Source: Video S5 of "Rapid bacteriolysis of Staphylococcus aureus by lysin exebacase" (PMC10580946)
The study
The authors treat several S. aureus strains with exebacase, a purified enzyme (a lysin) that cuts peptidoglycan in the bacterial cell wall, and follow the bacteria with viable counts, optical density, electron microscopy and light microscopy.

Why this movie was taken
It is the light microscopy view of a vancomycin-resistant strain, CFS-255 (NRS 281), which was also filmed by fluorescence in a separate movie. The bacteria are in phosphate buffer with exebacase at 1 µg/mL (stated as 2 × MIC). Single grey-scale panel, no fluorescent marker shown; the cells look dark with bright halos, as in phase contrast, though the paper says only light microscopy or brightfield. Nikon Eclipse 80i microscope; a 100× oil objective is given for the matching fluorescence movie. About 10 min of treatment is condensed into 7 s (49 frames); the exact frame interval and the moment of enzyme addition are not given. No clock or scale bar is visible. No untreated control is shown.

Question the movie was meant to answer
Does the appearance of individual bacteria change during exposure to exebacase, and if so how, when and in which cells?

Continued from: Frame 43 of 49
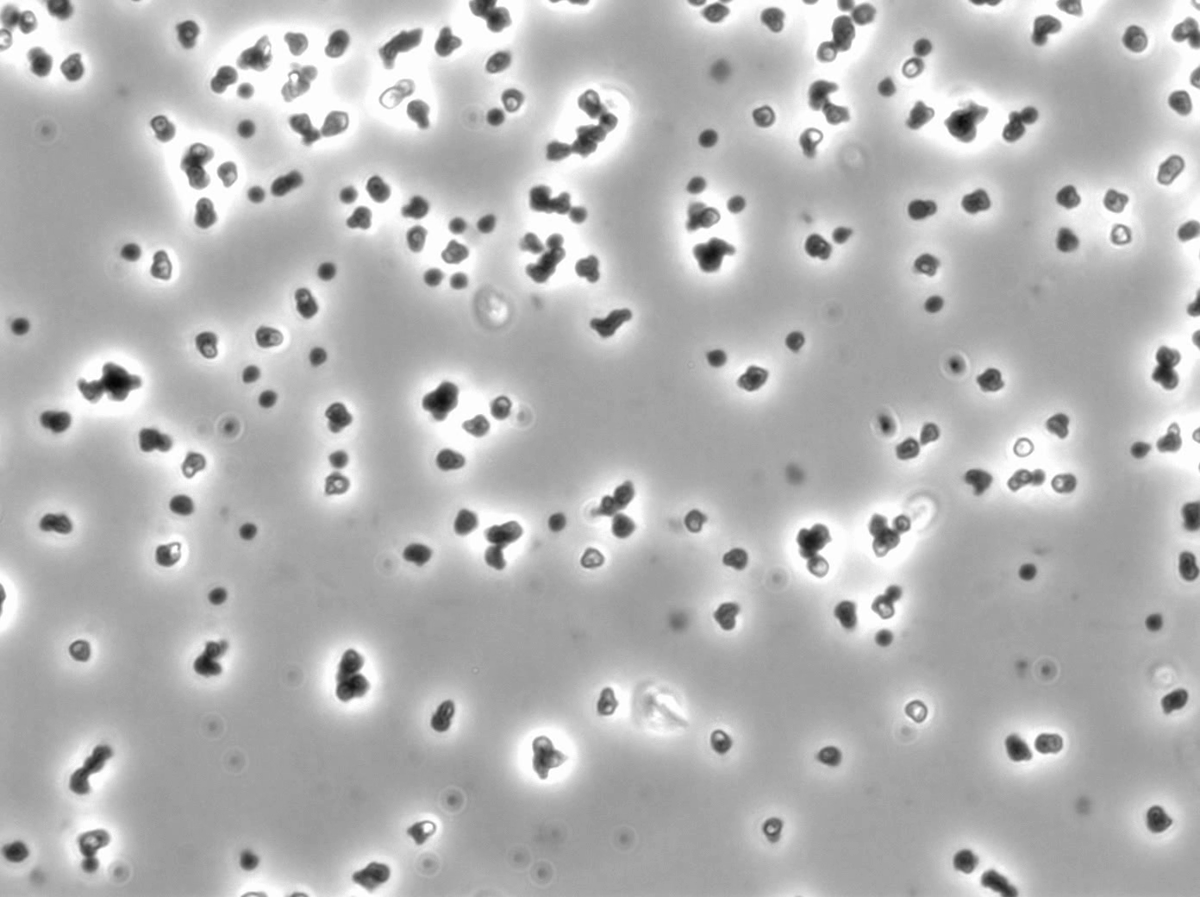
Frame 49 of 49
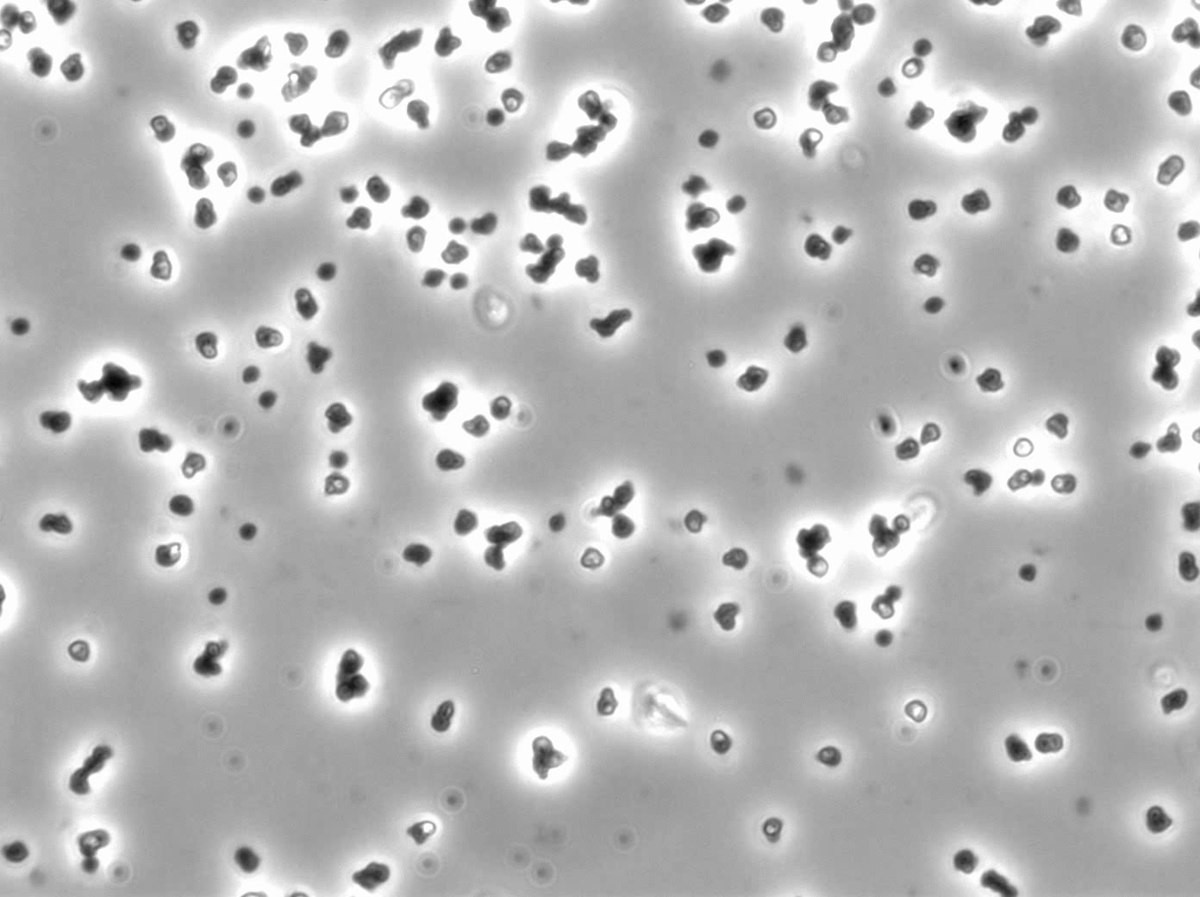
Walls are still breaking as the movie ends, so the enzyme's effect has not run its course. In the loose group of cocci left of the top centre, one broadens in a single step while its near neighbour stays round. A single coccus below and left of that group first becomes pointed, then three-lobed by the next frame, and afterwards barely changes. This again fits a small wall gap giving way and turgor relaxing after extrusion. The end cell of a nearby dark chain elongates late, and a coccus to its right becomes lobed only in the last frame.

Earlier failures still pale: two bodies in the upper half gain clearer centres within persistent outlines, probably through membrane leakage.

A scattered minority remains round and dark. Since previously intact cells kept failing, these may be delayed, but the movie cannot exclude survivors. Shape alone does not measure death, and without an untreated control, attributing these failures to exebacase remains an inference, though wall cutting explains them well.

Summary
*S. aureus* survives its turgor because cross-linked peptidoglycan bears the tension that the membrane cannot. From other work, exebacase cuts this wall from outside, at the D-alanyl-glycine bond (PMC8928733). Most cells were round and phase-dark at the start, although some were already pointed, lobed or pale. Times assume even frame spacing over about 10 min and run from movie start, not enzyme addition.

By about 2.5 min, scattered cocci had burst into lobed bodies, sometimes after a pointed stage that lasted from one frame to about three minutes. Typically most of the enlargement came within one frame (about 12 s). Failures continued through 5 min and had reached many more cells by 7.5 min, including cocci that had outlasted close neighbours. Most lobes stayed dark, so dense cytoplasm was initially retained, probably inside membrane pushed through a local wall gap. Failed cells then changed little or paled over minutes, probably through leakage, and their outlines persisted. The count of round, separate bodies fell from about 107 to 62 at 5 min and 29 at 10 min. Cells were still failing at the end, and roughly a quarter remained compact, a few of them pointed.

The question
The appearance of individual bacteria clearly changes: round, dark cocci become pointed, lobed or pale-centred. Frames 1, 13, 25, 37 and 49 show the progression. The changes are abrupt within many cells but unsynchronised across the population, affecting singles, pairs and clusters. In the lower-right pair, the already pointed cell fails at frame 15 and its partner at frame 26.

The movie answers how and in which cells fairly well, but when only partly, because the moment of enzyme addition and the frame interval are unknown. In the companion DAPI movie of the same strain, most cells likewise drop abruptly and one by one from a shared bleaching curve, and about a quarter stay bright, which agrees with asynchronous failure. Without an untreated control in either, attribution to exebacase is an inference, and shape alone cannot show death or rule out survivors.

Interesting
First, the close neighbours in the lower-right pair fail about two minutes apart, the visibly pointed one first. Local enzyme supply is unlikely to explain this alone; prior damage, septal stage, wall thickness or chance may set the delay. I am confident of the asynchrony, unsure of its cause. Fluorescent D-amino acids and labelled exebacase, imaged before rupture, could test whether septal stage or bound enzyme predicts failure time.

Second, paling seems to have two meanings. Some still compact cells pale and then turn dark and lobed within one frame, as the left-hand cell does at frames 8 to 9, so that paling cannot be loss of contents. After rupture, paling advances over minutes inside a lasting outline and does not reverse in the cells followed, which fits leakage. Even the right-hand ring first points and broadens abruptly at frame 11, then pales within about a minute, so cells may differ mainly in how fast they leak. I am confident of the order, moderately of the reading. Membrane dye, cytoplasmic GFP and propidium iodide in the same cells would order the events; an out-of-plane bulge must be excluded.

Third, many cells first point at one site, and some hold there for minutes. Weak spots may coincide with septa or division scars. This is a guess, because septa are not resolved. Wall labelling with correlative electron microscopy could map breach sites.

